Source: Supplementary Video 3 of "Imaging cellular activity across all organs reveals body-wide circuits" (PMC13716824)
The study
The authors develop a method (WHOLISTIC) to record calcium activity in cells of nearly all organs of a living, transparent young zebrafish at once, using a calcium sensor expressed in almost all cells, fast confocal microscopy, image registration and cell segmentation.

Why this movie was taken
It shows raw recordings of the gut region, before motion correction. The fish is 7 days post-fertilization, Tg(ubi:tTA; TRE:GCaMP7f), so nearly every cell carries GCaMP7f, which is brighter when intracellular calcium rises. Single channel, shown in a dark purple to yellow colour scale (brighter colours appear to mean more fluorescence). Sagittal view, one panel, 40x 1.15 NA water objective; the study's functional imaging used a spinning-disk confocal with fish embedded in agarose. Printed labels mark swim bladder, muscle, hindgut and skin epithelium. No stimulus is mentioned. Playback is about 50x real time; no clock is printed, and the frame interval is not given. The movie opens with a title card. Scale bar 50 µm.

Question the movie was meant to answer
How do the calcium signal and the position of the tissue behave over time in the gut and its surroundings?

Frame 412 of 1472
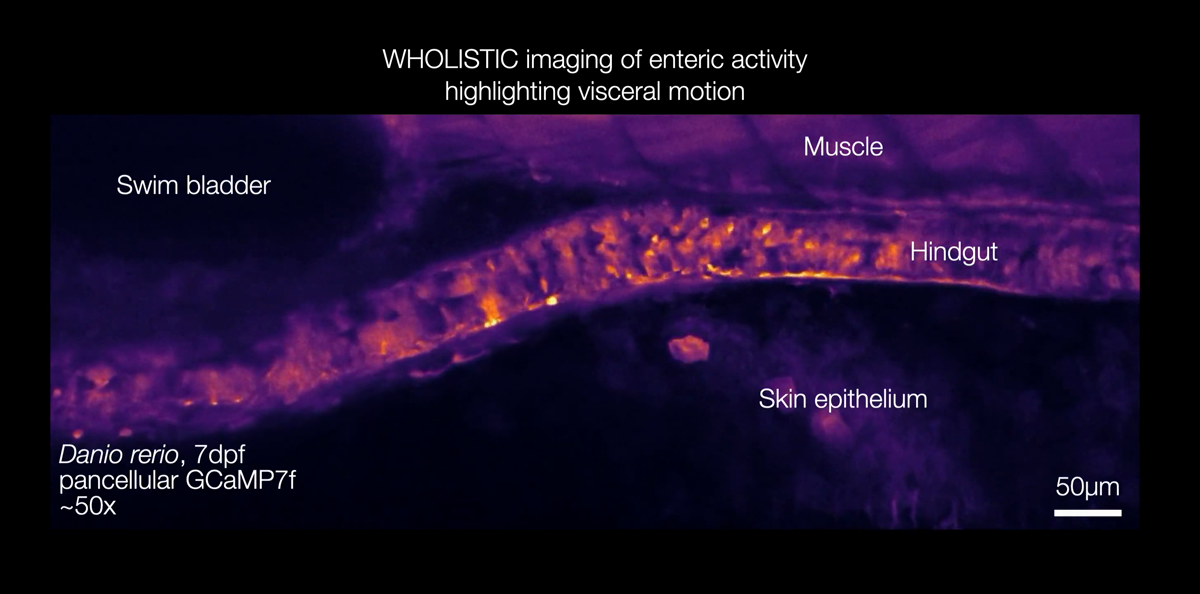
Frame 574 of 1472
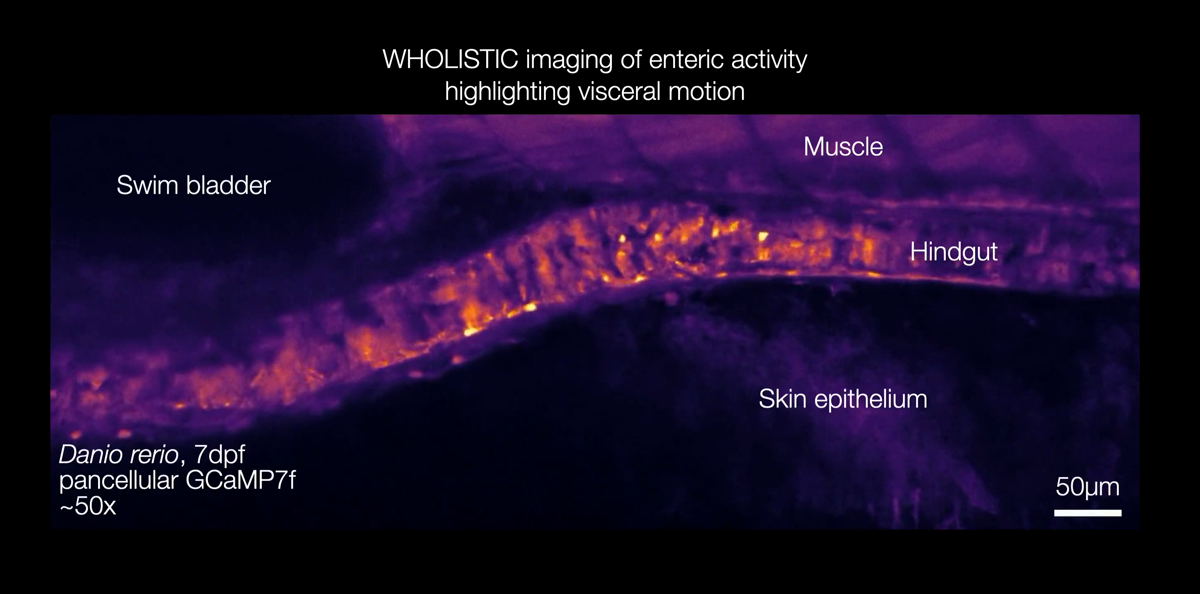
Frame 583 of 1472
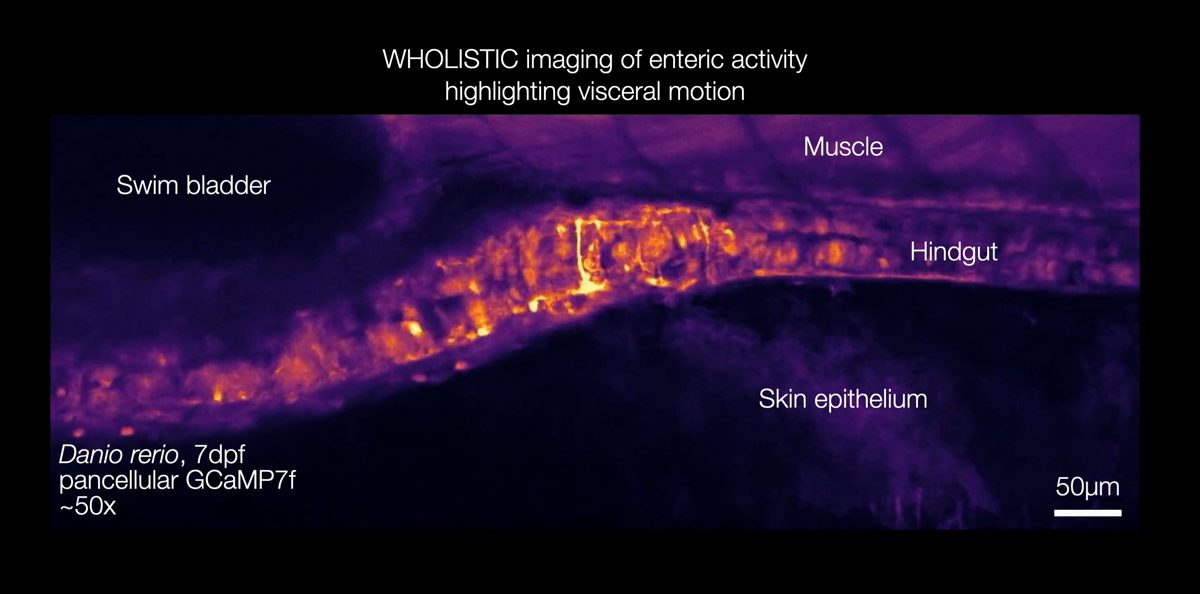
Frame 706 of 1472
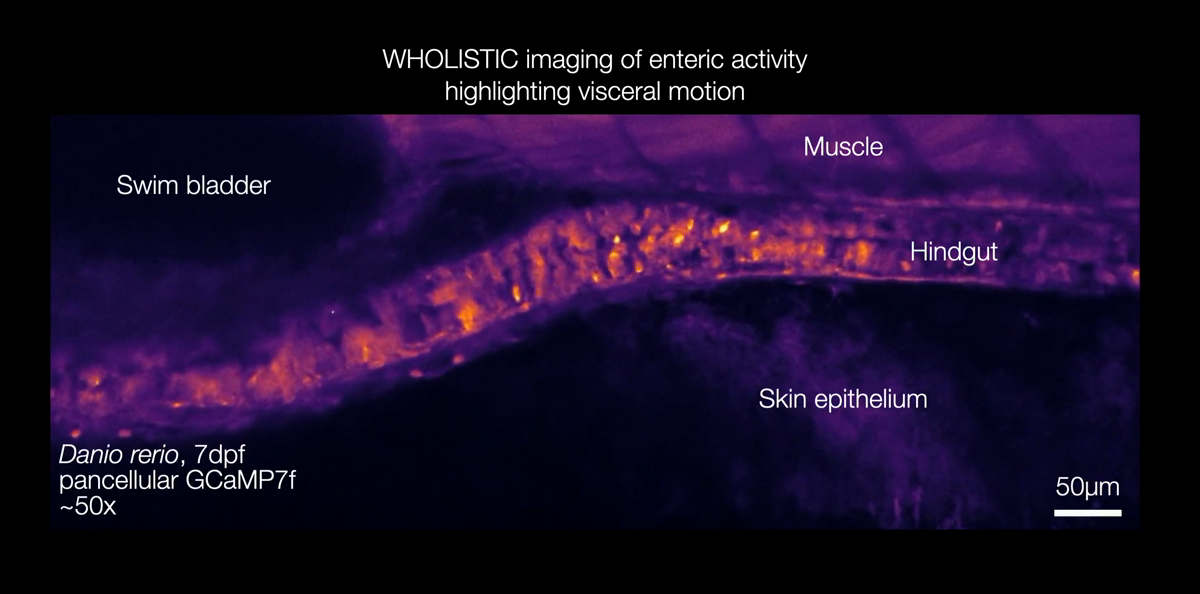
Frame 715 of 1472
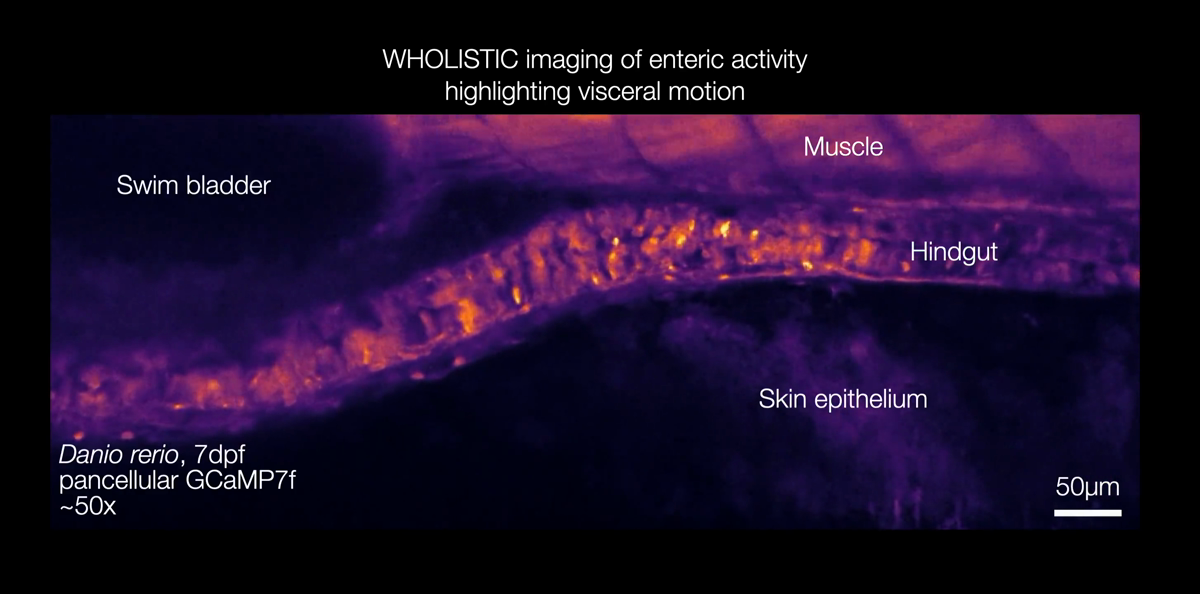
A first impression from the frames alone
One cell-like cross-strand with a broad foot flares repeatedly and can outlast the squeeze. Seen: the same curved strand, about 50 µm long, is very bright at 298, 454, 583, 923 and 1001. It remains as a thinner line at 611, 884-886, 949 and 1018, when the columnar epithelium is already back in focus. Its lower end widens into a foot along the lower wall, body-like at 583 and L-shaped at 1001. At the end (1435-1471) the lower-wall cells dim before the upper part of the strand flares. Inference: calcium in this cell outlasts contraction and may pass from foot to upper end. It could be a circular muscle cell, enteric neuron or interstitial cell. Mosaic tTA/TRE expression could make one ordinary cell stand out.

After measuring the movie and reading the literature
A gut-wall strand brightens with repeated gut movements
In one young zebrafish, a thin strand across the gut wall lights up at the same spot in 7 of 18 rhythmic gut-wall events, always when the gut is displaced from its resting view, and clearly stays bright after the view returns in only 2 of those 7; it is most simply a circular muscle cell moving through the focal plane.

What cannot be settled comes first. The movie is one plane in one fish, with no reference channel and no cell marker, so whether the strand brightens or merely comes into focus cannot be fully separated, and its cell type is unknown.

The strand itself is real. It crosses the gut wall at the crest of the arch, about 50 µm long and 3 µm wide, beside the same D-shaped epithelial cell each time. It flares in seven events (about frames 295, 442, 580, 865, 919, 997 and 1210), of which the first reader listed five. It is not alone: other cross-strands and longitudinal fibres light up with it.

The wall at its base brightens eighteen times, at 69 ± 12 displayed frames. The strand appears in seven of these, and in all seven the resting epithelium is strongly displaced from view (match 0.37-0.51). Seven milder events never show it; four strongly displaced ones do not either. Movement of the wall into the plane is therefore a large part of the story.

Does the brightness last after the view returns? Clearly in two of seven events. At 580 the excess is 21.9 over the view before and 14.5 over the view after, above null maxima of 14.4 and 6.4; 1210 behaves alike. Event 295 falls just short against the later view and well short against the earlier one, 919 passes only against a single frame, and 442, 865 and 997 do not pass. The fade is slower than that of skeletal muscle, but clipping and view change make this rough.

Nor was a squeeze found for the signal to outlast: the gut outline during the flare was equal or wider in seven of seven events, though plane change could affect this crude width. The claimed spread from foot to upper end is not supported. The last-event evidence belongs to another strand about 40 px away, and earlier leads coincide with the view jump.

The most ordinary reading is a circular smooth-muscle cell or bundle (about 50%, inferred). PMC8821699 shows such cells perpendicular to the larval gut axis with events of 40 ± 22 s. The broad base and network leave enteric neuron or interstitial cell open.

The source paper uses the movie to show displacement of cells by contraction. No passage found describes the strand; its figures could not be opened. No other movie opened shows this region at this magnification. What remains new is small: a repeat record of one unidentified strand.

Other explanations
1) Pure focus effect on a steadily bright cell: about 30%. For: displacement in 7 of 7 flares, 5 of 7 persistence tests not clear. Against: 580 and 1210 excess, gradual fade at shifts of 1 px or less at 607-619. A 1-2 µm depth offset cannot be excluded.
2) Enteric neuron or nerve bundle: about 20%. For: triangular foot and box-like network at 583 and 1213. Against: slow fade, unless firing is sustained.
3) Interstitial cell of Cajal: about 15%. For: network shape, regular events. Against: no marker; nothing separates it from muscle.
(1 is about the signal, 2-3 about the cell type; they can combine.)
4) Foot and strand are different cells: about 50%. For: 18 base events, 7 strand events. Against: they look continuous in flares, and the strand may simply be out of plane in the others.
5) Calcium passing from foot to upper end: about 10%. The foot brightens one or two kept frames earlier at 292, 577, 859-862 and 988-994, but the strand appears as the view jumps, and the final-event evidence is another strand.
6) Mosaic expression making one ordinary cell stand out: about 15%. Authors report 85-100% gut labelling in one founder, and other strands flare too.

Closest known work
PMC8821699 (opened): GCaMP3 in circular smooth muscle of zebrafish distal gut at 4-8 dpf. Same: perpendicular thin cells, repeated calcium events tens of seconds long, peristaltic-reflex-like events in unfed 7 dpf larvae; a mosaic line also shows putative neurons and muscle active together. Differs: strong calcium events there accompany contraction, whereas no narrowing is measured here; it does not, in the passages read, follow one strand against registered epithelium. What is left as new: only the repeat record of one unidentified strand in one fish. PMC12373395 and PMC7806270 (interstitial cell and muscle calcium in chick and mouse) seen as search abstracts only, not opened.

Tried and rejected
Foot-to-top spread: order confounded with the view jump. Late upper flare: another strand. 'Outlasts the squeeze' as a general claim: no squeeze in 7 of 7 and persistence clear in 2 of 7. Mid-strand ridge contrast as persistence measure: mostly at baseline soon after flares, so replaced by difference images with displaced-path nulls. Automatic registration fails in parts of flares (e.g. 298, 445-448, 913-925, 1441-1450); those values not used. A cross-event comparison in a check (424-436 with 610-622) was mismatched and not used. Skeletal twitches as cause: their peaks at 235, 709, 952, 1057, 1234, 1429 do not coincide with strand flares.

